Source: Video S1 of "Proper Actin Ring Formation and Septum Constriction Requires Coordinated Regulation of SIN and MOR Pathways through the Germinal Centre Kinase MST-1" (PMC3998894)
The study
The authors study MST-1, a germinal centre kinase of the filamentous fungus Neurospora crassa, and ask how it relates to two kinase networks, the septation initiation network (SIN) and the morphogenesis network (MOR). Septa are cross walls that divide hyphae into compartments; each is incomplete and keeps a pore.

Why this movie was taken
It is part of the basic description of where MST-1 is found in living hyphae. One hypha is shown in three panels: left, GFP channel (green, MST-1 fused to GFP); middle, red channel (FM4-64, a dye staining the plasma membrane); right, merge. The fusion is described as functional; the exact strain background for this movie is not stated. Live fluorescence microscopy, one image every 20 s, 23 frames; the printed clock (h:min:s) runs from 0:00:00 to 0:07:20. No scale bar is visible in the frames seen.

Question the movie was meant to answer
Where is MST-1-GFP while a septum forms, and how does its distribution change over time relative to the plasma membrane?

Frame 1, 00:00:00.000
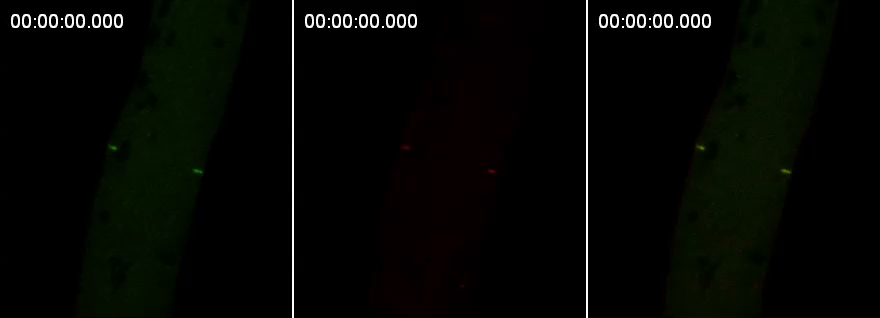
This hypha is building a septum, a cross wall made by inward growth of plasma membrane and new wall from the cell's side. In Neurospora, septation is known to begin earlier, with a tangle of cortical actin, tropomyosin and myosin cables that condenses into a contractile actomyosin ring (PMC4011870); as the ring tightens, vesicles deliver membrane and wall-synthesising enzymes at the growing edge, and closure stops short, leaving a pore through which cytoplasm and organelles can pass. The SIN kinases promote this process, while the MOR network is tied mainly to polarity and tip growth. MST-1 is a germinal centre kinase whose relation to the two is in question, so the movie asks whether it sits at the septum and whether it moves with the membrane's leading edge or stays along the whole wall.

Construction is already under way. MST-1-GFP and FM4-64 coincide in two short bars facing each other on opposite flanks, each reaching only about a tenth of the way across, as expected for an optical section through a shallow, ring-shaped ingrowth. MST-1 has therefore arrived by this stage, though its arrival was missed. A large pool stays diffuse in the cytoplasm, excluded from rounded organelles, probably nuclei or vacuoles, and the lateral membrane shows no comparable enrichment.

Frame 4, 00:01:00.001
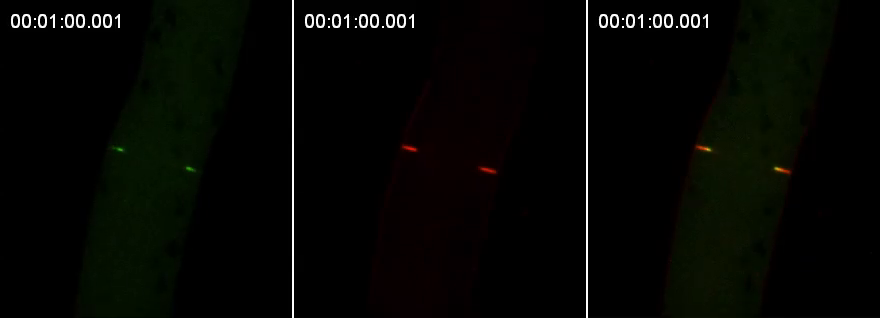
The septum is growing inward, and MST-1 is now concentrating at its leading edge instead of staying along the whole wall. In one minute both FM4-64 bars lengthen steadily from about a tenth to roughly a sixth of the hyphal width. MST-1-GFP, which first matched them, becomes strongest at their inner ends by 40–60 s, leaving a weak tail and mostly FM4-64 next to the lateral wall. This fits a kinase linked to the constricting actomyosin ring or the membrane just behind it. MST-1 could ride inward with the ring, or be recruited at the edge while older molecules leave the base; these images cannot separate the two.

FM4-64 also brightens sharply at the septum, probably because vesicle fusion is adding membrane as two closely apposed sheets form. Continuing dye loading may contribute, since the lateral membrane becomes faintly visible too. The cytoplasmic MST-1 pool remains large, so only part of the protein is at the septum.

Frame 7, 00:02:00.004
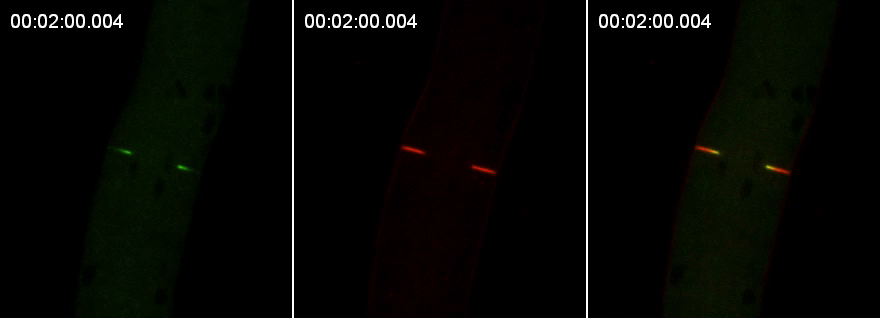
The septum keeps closing, with MST-1 staying at its advancing rim. Over this minute both FM4-64 bars lengthen together, at a fairly steady pace, from about a sixth to a quarter of the hyphal width. The remaining gap is thus about half the diameter; if the opening is round and centred, only about a quarter of the original cross-section is still open. Even advance from both flanks fits a ring constricting around its whole circumference.

MST-1-GFP peaks move inward with the membrane tips, trailing a fading tail, while FM4-64 remains strong back to the lateral wall. The kinase therefore marks where the septum is being built, whereas the membrane left behind persists. The tail suggests that MST-1 leaves the older membrane gradually, perhaps as ring-associated proteins disassemble.

Organelles excluding MST-1 change position between images, some lying near the opening, so the cytoplasm is still moving, though none can be followed through it.

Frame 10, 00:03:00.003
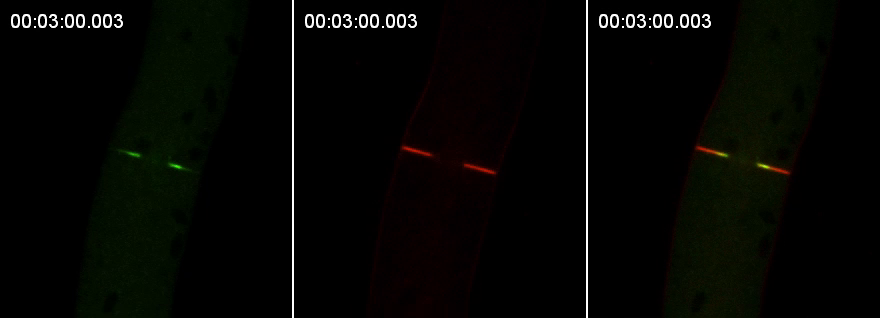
The septum keeps constricting at nearly the same linear speed, with MST-1 still riding on its inner rim. Each FM4-64 bar lengthens from about a quarter to about a third of the hyphal width, leaving a gap of roughly a third. If the opening is round, only about a ninth of the cross-section remains open. Steady closure despite a shrinking circumference suggests that ring tightening and wall synthesis stay coordinated, although each step inward now needs less new membrane and wall.

The MST-1-GFP peaks advance with the membrane tips, and their tails still fade toward the lateral wall while FM4-64 stays strong along the whole bar. MST-1 thus keeps its position relative to the growing edge, supporting recruitment to, or transport with, the constriction machinery rather than stable binding to septal membrane. The septal MST-1-GFP in this optical section has risen about 2.4-fold since 1:00, while the opening's diameter has halved. Much of this could be a similar total amount packed onto a shorter rim, though some new recruitment is not excluded.

Organelles that exclude MST-1 lie close to the opening, so the cytoplasm stays mobile there, but none is seen crossing.

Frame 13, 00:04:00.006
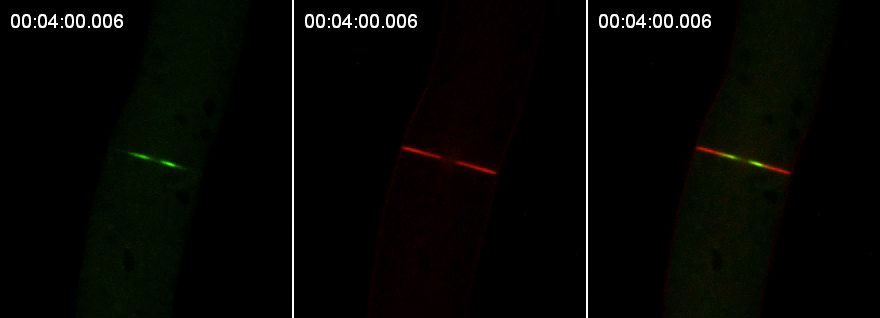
The septum is nearing the end of its inward growth, and MST-1 is converging with the rim toward the centre. Each FM4-64 bar lengthens at about the same pace as before, from roughly a third to just over two-fifths of the hyphal width. The gap is now about a sixth, leaving perhaps 3% of the cross-section open if the hole is round. The ring shows no clear slowing yet, so the final pore size cannot be read off.

The MST-1-GFP peaks close in on each other, while the outermost part of each bar, next to the lateral wall, is now nearly free of it despite persistent FM4-64. MST-1 leaving the older membrane as the rim advances would explain this.

Membrane-rich cytoplasm is gathered at the narrowing opening: faint FM4-64 streaks run along the hyphal axis into and out of it on both sides, strongest at 3:40 to 4:00 and nearly twice as bright as the cytoplasm beside the outer septum. They are probably vesicles or other internal membranes, either funnelled through the gap or waiting to fuse at the rim; direction cannot be read at this interval. A faint MST-1 link also spans the gap, probably the small ring's upper and lower rims blurring into the optical section. Neither shows a sealed wall.

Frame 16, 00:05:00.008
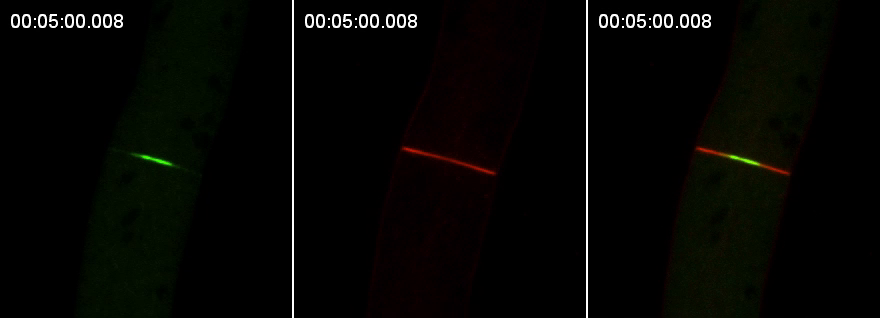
The septum has reached the last stage of constriction, and MST-1 from the opposite rims has come together around the future pore. The two MST-1-GFP peaks draw closer at each step, the bridge between them fills in, and by 5:00 they form an almost continuous band over roughly the central third of the septum. The opening shrinks without an obvious sudden stop.

FM4-64 shows the same closure: its central dip shallows until the membrane signal runs nearly unbroken from flank to flank. This need not mean a sealed wall, because *Neurospora* septa keep a pore, and a narrow one would be blurred over at this resolution.

MST-1 remains strong at the centre, with only faint tails toward the lateral wall, so reaching this stage does not immediately release it. Septal MST-1-GFP in the section rises by about a third between 4:00 and 4:20, then levels off, although its brightest part is at the display limit from 4:20, so a further rise could be hidden. The step could reflect the ring becoming small enough to fit within the optical section, the same molecules packed around a smaller rim, or fresh recruitment from the still-large cytoplasmic pool.

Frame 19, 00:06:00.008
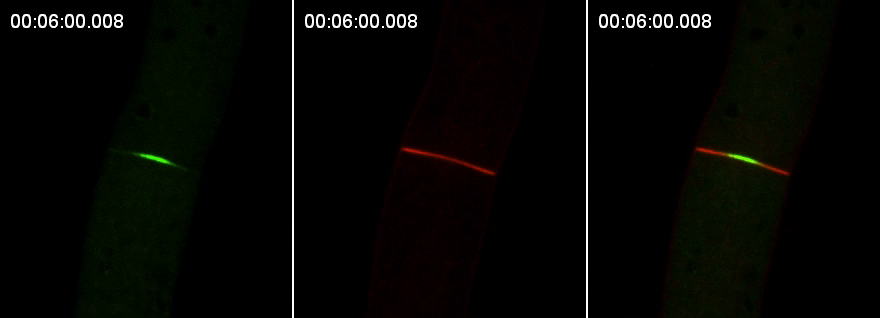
The septum has switched from growing inward to a finished-looking cross wall, with MST-1 held at its centre. The last FM4-64 dip is gone by 5:20, so visible ingrowth took at least five minutes, close to the roughly 5.5 minutes reported for this species (PMC4011870). The two MST-1-GFP peaks fuse into one spindle-shaped patch, widest in the middle, while its bright part still spans about the central third. MST-1 therefore has not collapsed onto a narrow pore margin or left; it probably covers the inner part of the wall around the small pore. The formin BNI-1 likewise ends on the innermost third, and then disappears (PMC4011870).

The septum was almost straight at 5:00 and now bows gently toward one compartment in both MST-1-GFP and FM4-64. The bow roughly doubles, from about 1% to 2% of the hyphal width, but unevenly, easing at 5:40 before deepening again. A young, flexible wall that nearly blocks the hypha would flex like this if pressure differed between the two sides. Organelles excluding MST-1 crowd, at 5:20 to 5:40, into the compartment toward which the septum bows, so that crowd is not what pushes it. None is seen passing through, so an open pore is not shown.

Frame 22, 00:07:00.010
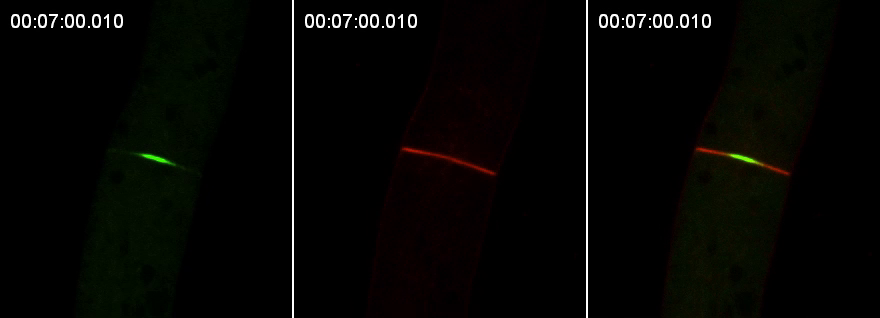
The septum flexes and then settles, while MST-1 stays at its centre instead of dispersing once visible ingrowth has ended. The bow is deepest at 6:20, when the FM4-64 line is displaced by almost 4% of the hyphal width, then relaxes to a little under 3% by 6:40 to 7:00. At 6:20 the FM4-64 line lies further out than the MST-1-GFP patch, which suggests that the septum was moving between the two exposures if the channels were taken in turn. The young wall is thus still flexible at 6:20, probably yielding to a changing pressure difference; the steadier bow afterwards could mean a steadier load or a stiffening wall.

The MST-1-GFP patch remains spindle-shaped and keeps its width, about the central third, with faint tails toward the lateral wall. FM4-64 runs along the whole septum and is weaker at the centre than near the flanks, so the MST-1 peak is not simply a result of more membrane there. MST-1 is probably held by proteins around the pore, either remnants of the contractile ring or a longer-lived pore-associated complex. One minute of persistence cannot separate these, or show whether the bound molecules exchange with the cytoplasmic pool.

Organelles excluding MST-1 keep changing position on both sides, so cytoplasm remains mobile in each compartment, but none is seen crossing the septum.

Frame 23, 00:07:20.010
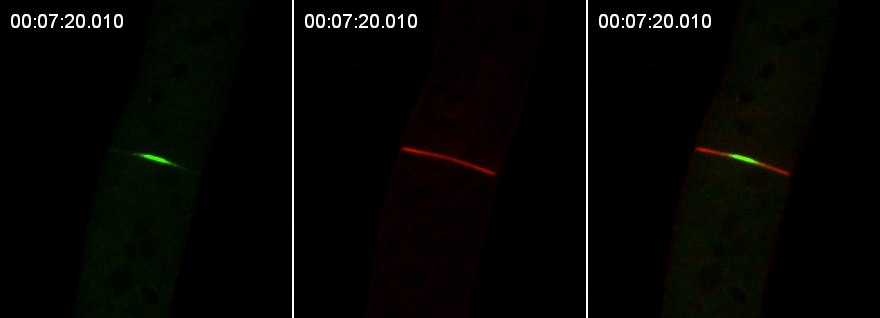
The septum did not visibly change over these last 20 s: MST-1 stays in its spindle-shaped patch at the centre, FM4-64 runs unbroken from flank to flank, and the gentle bow is the same. Any slight difference in the patch is no larger than the variation between neighbouring images. MST-1 has now stayed at the centre for about two minutes after visible ingrowth ended, so reaching closure does not by itself trigger its prompt release. Two minutes is too short to say whether it stays for good. Organelles excluding MST-1 have again shifted on both sides while the septum stays put, so the cytoplasm remains mobile around a wall that has come to rest.

Across the movie, MST-1 follows the septum's growing rim inward and ends up concentrated at the centre, probably around the pore, while most of the older septal membrane loses it. In *Neurospora* the SIN proteins DBF-2, SID-1 and CDC-14 also form constricting rings and remain at the pore of the mature septum (PMC3804505), so MST-1 is in the right place to work with them. Location alone does not show whether MST-1 drives, restrains or merely accompanies closure, nor whether it works through the SIN or the MOR.

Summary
A Neurospora septum grows inward as a ring of membrane and wall, guided by a contracting actomyosin ring, and normally leaves a pore. At 0:00 this septum has already begun: MST-1-GFP and FM4-64 coincide in two short bars on opposite flanks, while much MST-1 stays in the cytoplasm. By 1:00 MST-1 concentrates at the bars' inner tips. From 1:00 to about 4:00 both flanks advance together at a steady pace, each by about 8% of the hyphal width per minute. MST-1 travels with the rim and leaves a fading tail, while FM4-64 persists back to the lateral wall. At 4:00 the gap is about a sixth of the hyphal width, and faint FM4-64-stained internal membranes stream along the hyphal axis at the opening. Around 5:00 the MST-1 peaks meet and FM4-64 runs nearly unbroken across the hypha. By 6:00 MST-1 forms one spindle-shaped patch over the central third and the septum bows toward one compartment, most deeply at 6:20 and then steadily to 7:20. MST-1 probably surrounds a pore too small to resolve here.

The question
During ingrowth, MST-1-GFP sits mainly at the septum's advancing inner edge, with a separate diffuse cytoplasmic pool. It first matches the short FM4-64 bars (0:00), then peaks at their inner tips (2:00), converges while the outer membrane becomes nearly free of it (4:00), and remains as a central patch after visible closure (6:00, 7:20). FM4-64 instead stays along the whole septum. The movie answers the question clearly for this one hypha from early ingrowth onward. It does so only partly at the ends: MST-1's arrival precedes the first frame, its eventual fate follows the last, and the pore is unresolved. Function and pathway are not tested, although SIN proteins are known to follow a similar course, from constricting ring to mature pore (PMC3804505).

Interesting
The septum bows and flexes as visible closure ends: the bow grows unevenly from 5:00, peaks at 6:20 and relaxes slightly. A fluctuating pressure difference across a flexible young wall could do this; uneven wall growth alone would not easily explain the partial recoil. The movement is clear, its cause uncertain. Cutting one compartment or applying osmotic shock while imaging should change or reverse a pressure-driven bow.

Closure keeps a roughly constant linear speed although the circumference shrinks. Tightening, rather than membrane supply, may set the pace. Confidence is moderate, from one septum at 20 s intervals. Tracking many septa in hyphae of different widths, with partial myosin or chitin synthase inhibition, would test this.

Septal MST-1-GFP in the section rises roughly in inverse proportion to the opening's diameter from 1:00 to 4:00. A nearly fixed amount of MST-1 may therefore ride the rim and become concentrated, with little net recruitment. Confidence is low to moderate, because one optical section samples only part of the ring and bleaching is uncorrected. Z-stacks to sum the whole ring, and photobleaching one flank during ingrowth, would separate carrying from exchange.

